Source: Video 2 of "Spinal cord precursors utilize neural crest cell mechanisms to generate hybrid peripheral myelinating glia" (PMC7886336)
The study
The authors use live imaging and genetics in zebrafish to ask where motor exit point (MEP) glia, glial cells associated with spinal motor nerve roots, come from and what controls their development, including the transcription factor gene foxd3.

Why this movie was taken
It is the loss-of-function half of a pair, the other being heterozygous siblings. The fish is foxd3:mcherry;olig2:egfp and homozygous for the foxd3:mcherry gene trap, so it is a foxd3 mutant. Green (olig2:egfp) labels motor neurons with their axons, and oligodendrocyte lineage cells; MEP glia express it only weakly and briefly. Magenta (foxd3:mcherry) labels cells expressing foxd3, including MEP glia. Single panel of the spinal cord and a motor nerve; the white open arrowhead marks foxd3+ MEP glia. Spinning disc confocal, stated as 48 to 72 hours post-fertilization, one image every 15 min, played at 10 fps. No clock or scale bar is visible; the file holds more distinct frames than that interval predicts, so exact timing is unsure.

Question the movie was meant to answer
In a fish without working foxd3, where are the foxd3+ MEP glia and olig2+ cells, relative to the spinal cord and motor nerve, over this period?

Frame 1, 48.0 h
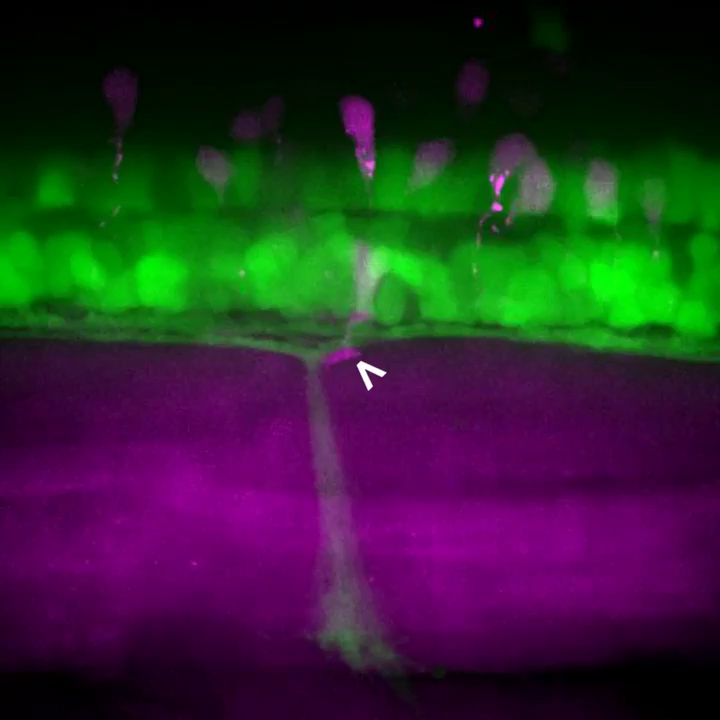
The ventral spinal cord sends motor axons out through a motor exit point, the gateway where MEP glia normally leave the cord to ensheath and myelinate the nerve root. Earlier work showed that these glia also keep oligodendrocyte progenitors inside the cord (PMC4181976), and that Foxd3 is needed for them to delaminate from the lateral floor plate (PMC12873578). This fish lacks working Foxd3, but the gene trap still reports cells that have switched the locus on. The experiment can therefore follow where those cells go without the protein, and whether olig2+ cells cross the exit point.

Motor axon outgrowth is well established at the start: olig2+ motor column cells fill the ventral cord, and their axons converge at the exit point into one nerve that runs ventrally and splays at its far end. A tall foxd3+ cell body stands in the motor column above the exit point, partly mixed with olig2 signal by overlap or weak expression. Its foot rests on the cord's ventral edge, and a thin foxd3+ process crosses the axon tract to a small, flattened foxd3+ part just outside the cord beside the root. This is most simply one MEP glial cell with its soma still inside and its leading end at the gateway, although two touching cells are possible. Foxd3 is thus not strictly needed to switch the locus on or to reach the border. In the heterozygous sibling movie, a rounded foxd3+ cell body already lies outside on the root at the start. No olig2+ cell body is evident along the mutant's nerve. More dorsally, teardrop-shaped foxd3+ cells with thin ventral processes are probably interneurons.

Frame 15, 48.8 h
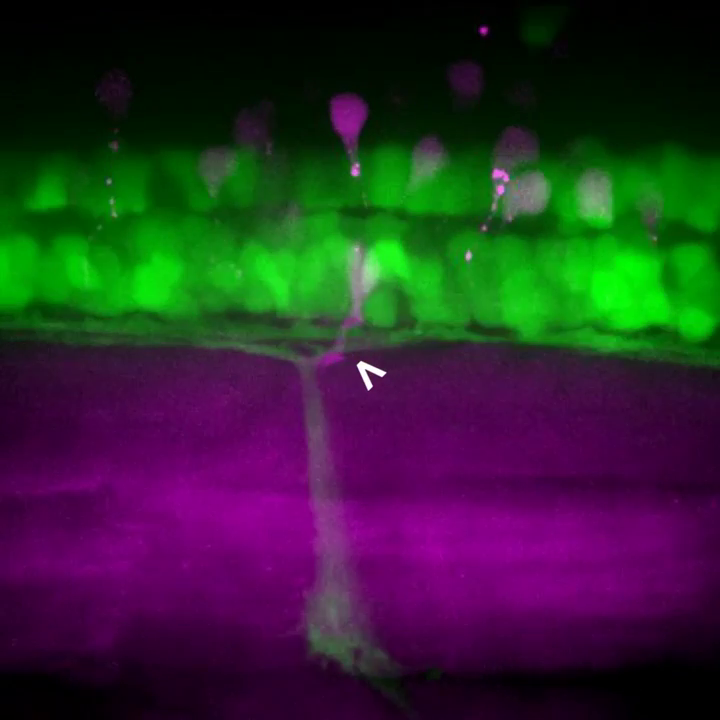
The foxd3+ MEP glial cell holds its place, with its soma in the motor column and its flattened end just outside the cord beside the motor root. The process joining the two is continuous in this interval: it leaves the soma's foot at the cord's ventral edge and bends across the axon tract to the outer part. The soma stands beside a brightly olig2+ cell, so the mixed signal noted earlier is probably partly overlap. The outer part makes no clear advance along the nerve, and its small displacement mostly matches that of the root and surrounding tissue. A cell that touches the nerve root but leaves its body behind has either stalled or not yet started to exit.

No olig2+ cell body leaves through the exit point, and the axon bundle keeps its course. In the dorsal foxd3+ cells, mCherry puncta shift between frames within the ventral processes, probably as reporter-filled vesicles or lysosomes moving along them rather than cells migrating.

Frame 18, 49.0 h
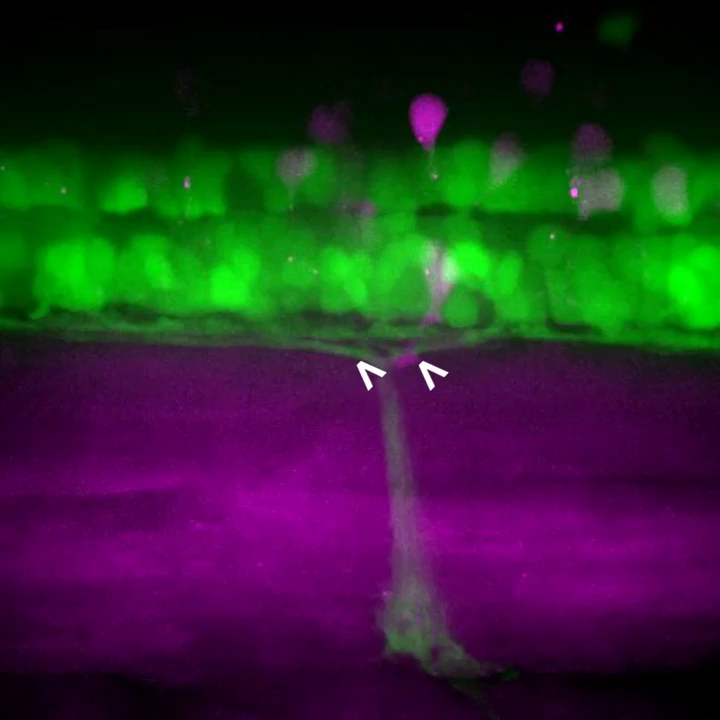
The foxd3+ MEP glial cell remains settled at the exit point, with its outer part beside the top of the motor root and its soma still in the motor column. The cord, nerve and glial cell all shift together, so this is movement of the fish or stage, not migration. No separate foxd3+ cell is evident at the second arrowhead, which sits at the old marker position.

The process across the border looks thinner but can still be traced. The focal plane changed with the shift, because one dorsal foxd3+ cell dims strongly while another comes into view, so the thinning need not be retraction.

The dorsal foxd3+ cells keep their relative positions. Several of their puncta disappear or change place, which fits mobile vesicles but is confounded here by the refocus. Olig2+ cell bodies remain in the cord, with none evident on the nerve.

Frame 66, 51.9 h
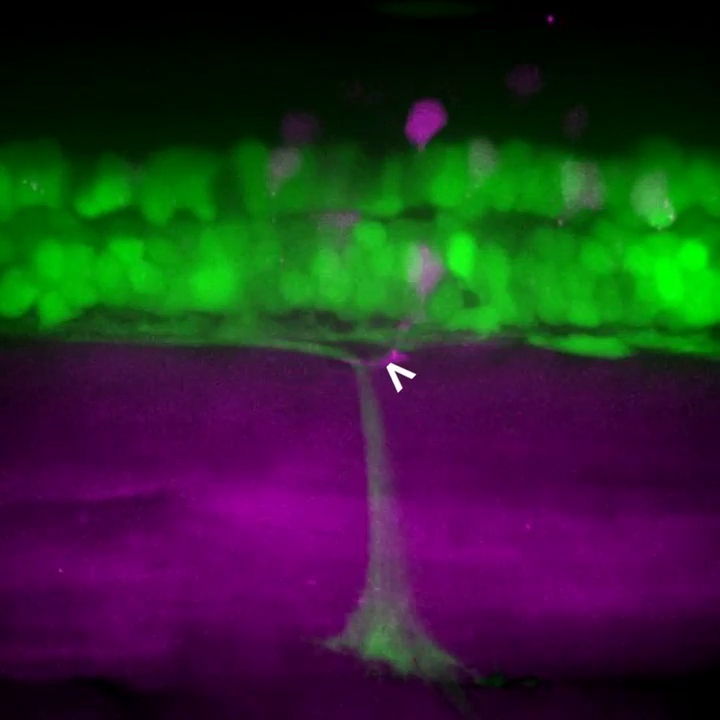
An olig2+ cell separates from its bright neighbour and moves to the cord's ventral edge. The bright cell beside the foxd3+ soma becomes two-lobed at 50.4–50.8 h; its lower lobe reaches down to the border at 51.0 h, and by 51.1 h a spindle-shaped olig2+ cell lies along the border while the upper lobe stays behind as a smaller body. The spindle is therefore probably the lower lobe, either a daughter cell or a second progenitor that had been overlapping, although entry from another focal plane is possible. It lies along the border, not on the nerve, and resembles an oligodendrocyte progenitor using the axon tract as a path.

The foxd3+ MEP glial cell still stays at the exit point. Its tall soma rounds up inside the motor column at about 50.4 h and keeps a thin ventral process to the part outside. Foxd3+ puncta lie in mid-process at 51.5 h, close to the outer part at 51.7 h and in mid-process again at 52.0 h, as expected if cargo travels through one continuous cell, though separate vesicles could look the same.

At the nerve's far end, the motor axons fan wider and send out fine side projections, suggesting continued branching over muscle.

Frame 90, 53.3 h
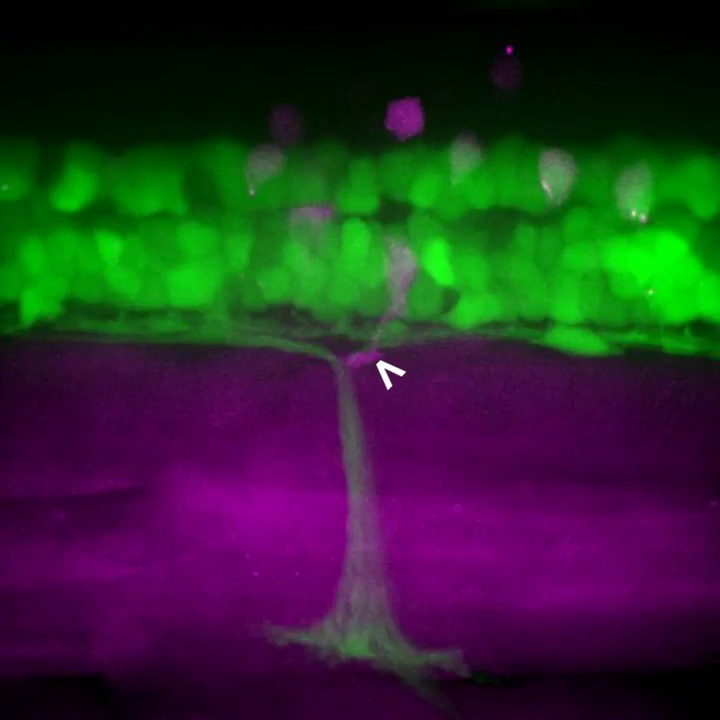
The foxd3+ MEP glial cell remains engaged with the exit point without travelling down the nerve. The flattened part outside the cord has spread along the border until it touches the top of the motor root. Inside, the soma stretches ventrally, and its process thickens, appears beaded at 52.9 h, then runs almost continuously to the part outside. This strengthens the reading of one cell with its soma still in the cord and its leading end at the exit point. Foxd3 loss then spares probing of the border, and exit of the soma could be stalled or just not yet under way.

A ventral olig2+ cell extends a process along the cord's edge toward the spindle-shaped cell, then withdraws and rounds up while the spindle stays put. This is probably contact sampling between progenitors. No olig2+ cell body is evident on the nerve.

Distally, axon branches reach farther sideways, consistent with continuing growth.

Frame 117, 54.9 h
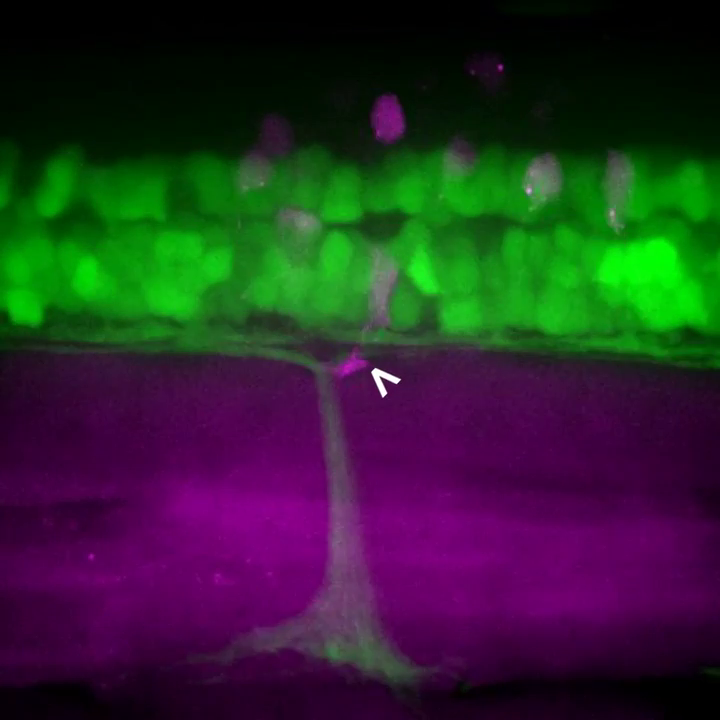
The spindle-shaped olig2+ cell gives up its place along the cord's ventral edge. It holds there until about 53.8 h, shortens into a compact body reaching into the motor column at 54.1 h, and is gone from the border by 54.4 h. The direction suggests a probable oligodendrocyte progenitor retreating inward, although it could have left the focal plane. Either way, it did not enter the nerve, so Foxd3 loss has not yet produced a visible olig2+ exit here.

The foxd3+ soma stays in the cord, its lower end broadening at the ventral edge of the motor column. A bright punctum sits at that end around 53.8–54.1 h, and spots later appear near or within the part outside. Cargo moving along the thin connection would favour a single stalled cell, but separate vesicles in two touching cells remain possible. The outer part contracts into a wedge beside the root without advancing.

Distally, motor axons lengthen markedly along one side, so outgrowth continues without glial advance.

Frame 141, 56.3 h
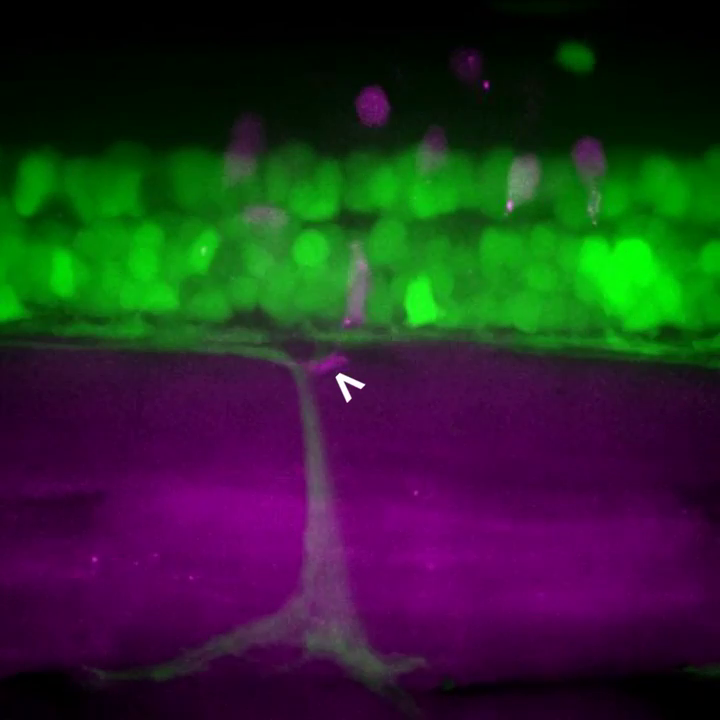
Olig2+ cells are now clearly moving within the cord. One appears above the main olig2+ domain from 55.1 h, first with a taper pointing dorsally and by 55.6 h as a separate oval body. This is probably an oligodendrocyte progenitor dispersing dorsally, as they do in normal larvae at this age, although entry into focus could contribute. The bright cell beside the foxd3+ soma slides ventrally, mostly after 55.6 h, and reaches the cord's ventral edge as a compact body by 56.3 h. It also moves away from the foxd3+ soma and exit point, so it is not heading for the nerve.

The foxd3+ soma narrows but stays inside, with a punctum at its ventral end; the outer part flattens beside the root without advancing. The link between them thins to a faint thread by 56.0–56.3 h but is not clearly broken, so the cell still seems anchored at the border.

Distally, the motor axons' long side branch extends considerably farther, still without visible foxd3+ glia along it.

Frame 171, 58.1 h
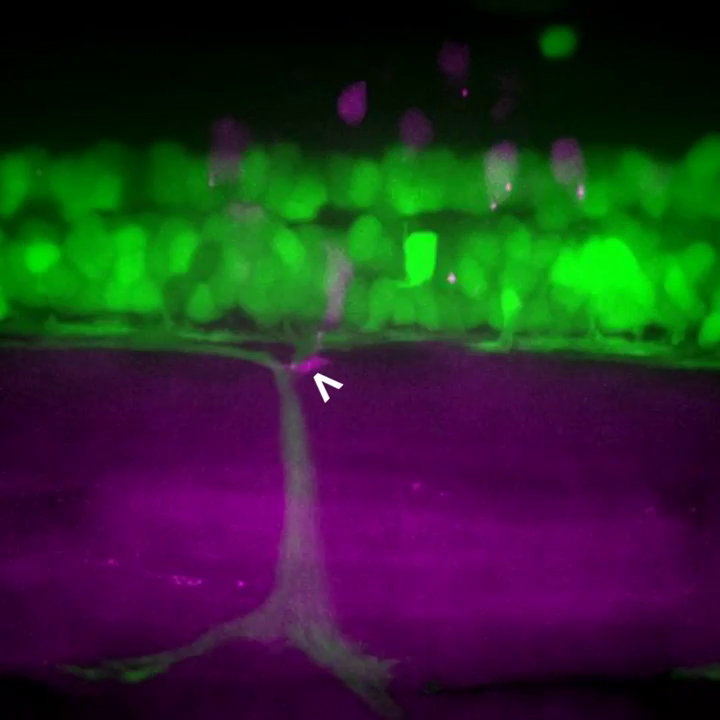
The bright olig2+ cell reverses course: its slide to the cord's ventral edge proves to be a brief excursion. It pulls away from the border by 56.9 h and rounds up, then sends out side processes from 57.5 h. By 58.1 h it has moved further dorsally as an elongated body with a fine dorsal process and a ventral foot. Such rounding, probing and reversal suggest an oligodendrocyte progenitor sampling its surroundings. Another olig2+ cell becomes clear along the ventral edge by 58.1 h, its foot spreading over the axon tract. It may have migrated there or entered focus, but it too stays inside the cord.

The foxd3+ link across the border thickens again from 56.7–56.9 h and persists, so the faint thread was a passing thinning or a focus effect. This again favours one cell with its soma inside, though two touching cells remain possible. The soma makes no clear progress outward, and the outer part stays compact beside the root. Distal axons show little net extension.

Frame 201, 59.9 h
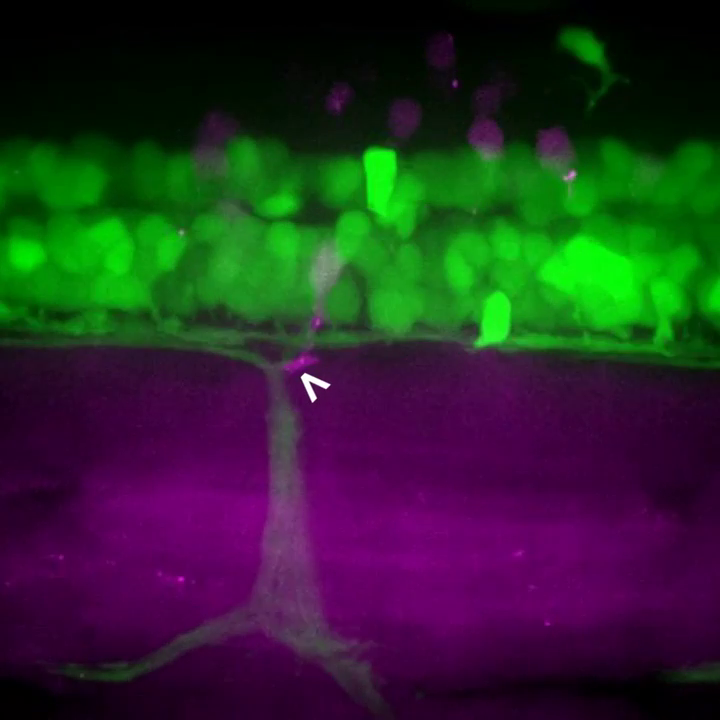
The olig2+ progenitor that had been probing the ventral border now commits to a rapid dorsal move. By 58.4 h it is stretched, with a rounded leading soma and a trailing ventral process. It reaches the dorsal edge of the main olig2+ domain by 58.7 h, then largely stays there, narrowing and refilling. This burst then pause fits oligodendrocyte progenitor dispersal within the cord. The earlier dorsal cell elongates from 59.0 h and grows a branched process by 59.9 h, strengthening its reading as a progenitor.

Another olig2+ cell fills out at the ventral edge by 58.4 h, its foot briefly probing along the axon tract. It remains inside, some distance from the exit point.

The foxd3+ soma draws dorsally into a rounder body, leaving a thinner process with a punctum at the ventral edge from about 59.0 h. It connects almost continuously toward the part outside, which stays beside the root. One cell anchored at the border but failing to pull its soma out is increasingly plausible, though unproven.

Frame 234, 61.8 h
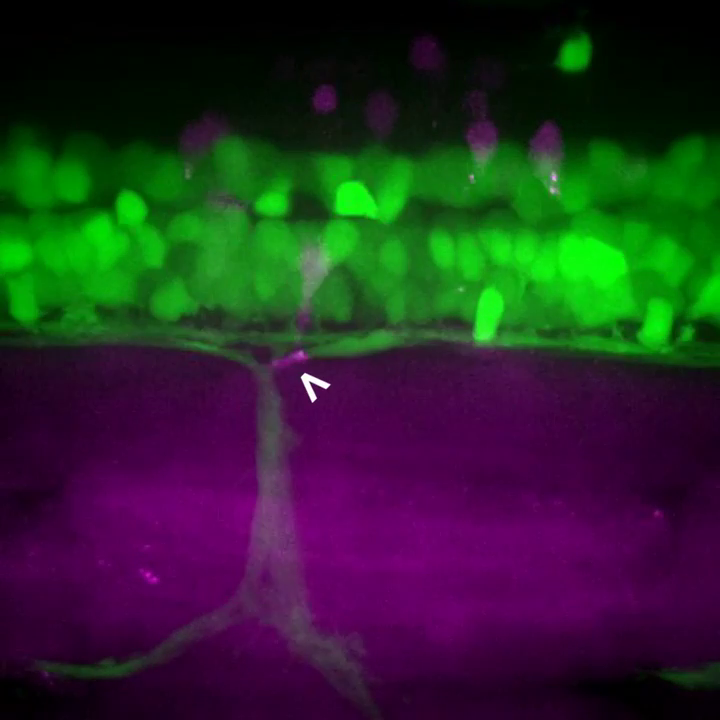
An olig2+ cell now approaches the motor exit point along the cord's ventral edge. A small body drops from the motor column toward the axon tract at 60.8 h, and by 61.2 h a flattened spindle lies there, its tapered end directed at the exit point. By 61.8 h that tip comes close to, perhaps touching, the foxd3+ part outside. This is probably an oligodendrocyte progenitor using the tract as a path. It resembles the spindle that withdrew earlier, and its body has not entered the nerve.

The foxd3+ soma remains inside, its process still reaching the border. The outer part brightens at its cordward end at 61.2 and 61.8 h without advancing, and a bright punctum lies in mid-process at 61.3 h, so cargo may be passing between soma and tip. The glial cell may offer contact at the gateway but little coverage of the nerve.

The bright dorsal progenitor holds its shape until 61.3 h, then shortens into a compact wedge just dorsal to the motor column; it has lost its processes but has not returned to the ventral cord. The most dorsal olig2+ cell withdraws its process and rounds up, perhaps before moving or dividing.

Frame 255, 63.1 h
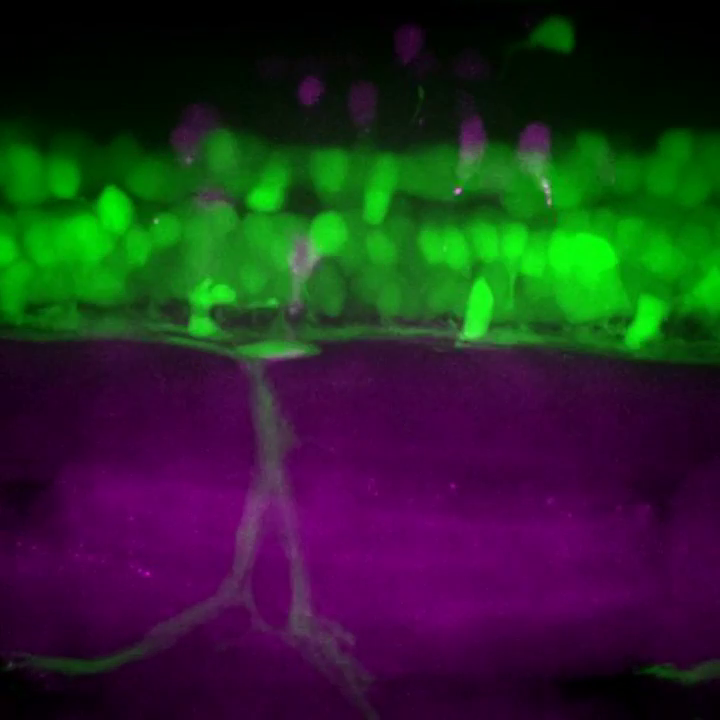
An olig2+ cell now reaches the motor exit point. The spindle approaching along the cord's ventral edge slides steadily toward the root, mostly after 62.3 h, and by 63.1 h it lies across the top of the root, shortened and brighter. This is probably an oligodendrocyte progenitor poised at the gateway; it has not moved down the nerve.

The foxd3+ outer part does not visibly hold it back. The link to the soma inside is bright and beaded at 62.0 h, then becomes fainter, while the outer part flattens to a thin rim beneath the olig2+ cell, either displaced or partly masked by overlap. The soma still does not exit.

On the root's other side, a rounded olig2+ cell abruptly branches by 63.1 h, with a foot at the ventral edge and a fine process toward the foxd3+ process. The bright dorsal olig2+ cell shrinks, splits into two rounded bodies at 62.0 h and a cluster of small beads by 62.4 h, and is gone by 62.6 h. This sequence suggests the cell died and was cleared, although no death marker was used and it could have left the plane.

Distally, the nerve separates into two bundles. The heterozygous sibling's nerve is forked too, so this is probably ordinary branching of motor axons rather than an effect of losing Foxd3.

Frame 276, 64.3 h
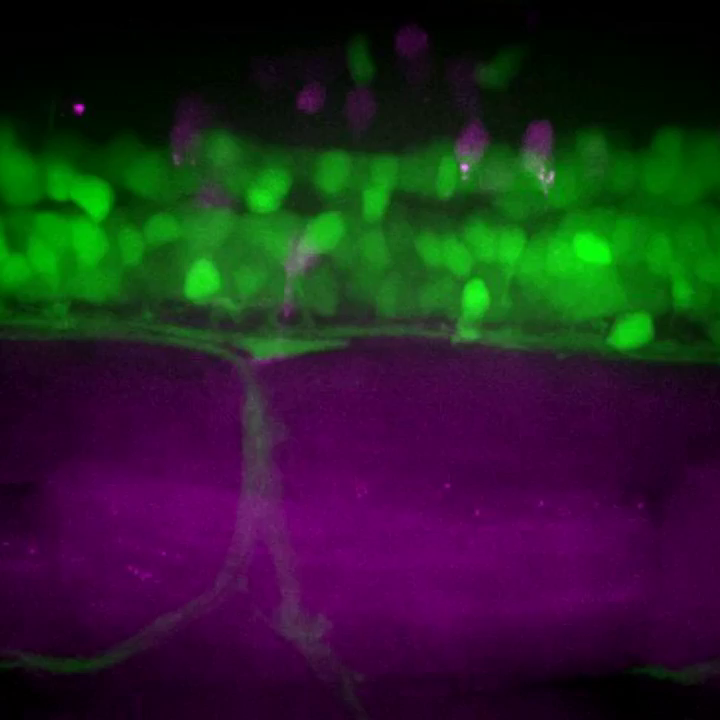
The olig2+ cell at the motor exit point settles in and spreads rather than migrating down the nerve. Its bright, flat spindle becomes a dimmer wedge by 64.2–64.3 h, one arm extended along the cord border and its apex pressed onto the top of the root. This is probably an oligodendrocyte progenitor testing the gateway; the whole field dims at the end, so lower olig2 expression cannot be inferred. The foxd3+ part outside persists at most as a thin rim beneath it, while the foxd3+ soma and its ventral process stay inside the cord.

Other olig2+ cells keep probing. The branched neighbour withdraws its foot and processes by 63.7 h, flattens briefly toward the exit point at 64.2 h, then rounds up. Dorsally, an elongated olig2+ cell appears from 63.7 h, consistent with dispersal or entry into focus.

The nerve's split partly reverses: the fork moves distally, probably as axon bundles zip back together by adhesion, so the loosening was not lasting.

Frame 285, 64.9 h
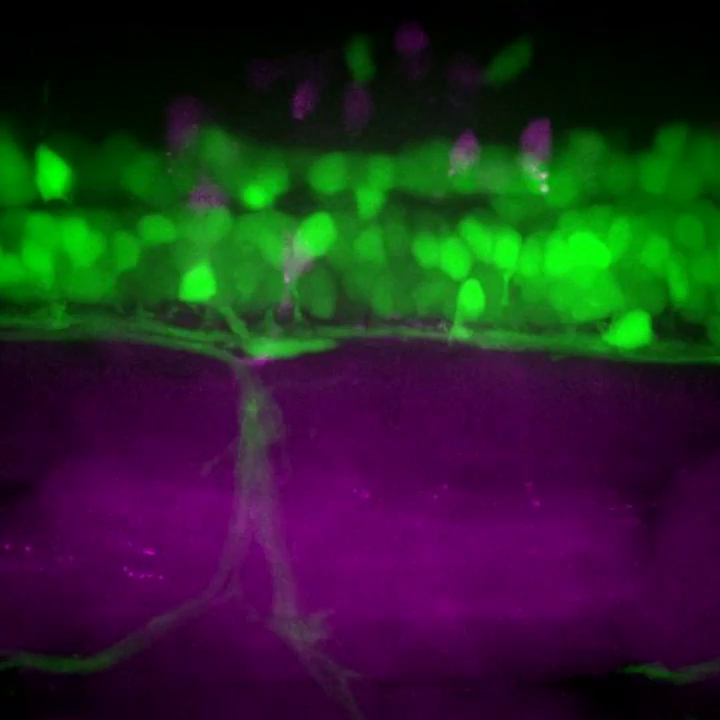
The olig2+ cell holds the motor exit point without pushing its body into the nerve. Its wedge flattens back into a spindle along the cord border by 64.9 h, drawing its apex off the root, as expected of a progenitor probing rather than committing. Its signal recovers with the rest of the field, so the earlier dimming was not a loss of olig2 expression. The foxd3+ rim becomes distinct beneath it again from 64.7 h, so the outer glial part was masked rather than lost, though it still covers only the top of the root.

Inside, the foxd3+ soma stays put, but the foxd3+ spot at its ventral end is lost from the border by 64.9 h as signal appears higher up, possibly cargo or a process drawing inward. A stout olig2+ strand now spans from the motor column to the gateway, perhaps a neighbour's process or motor axons coming into focus.

Fine projections appear along the proximal nerve, probably axon side branches. In the dorsal motor column, a bright olig2+ cell appears further dorsally by 64.5 h and then rounds up, suggesting a quick hop.

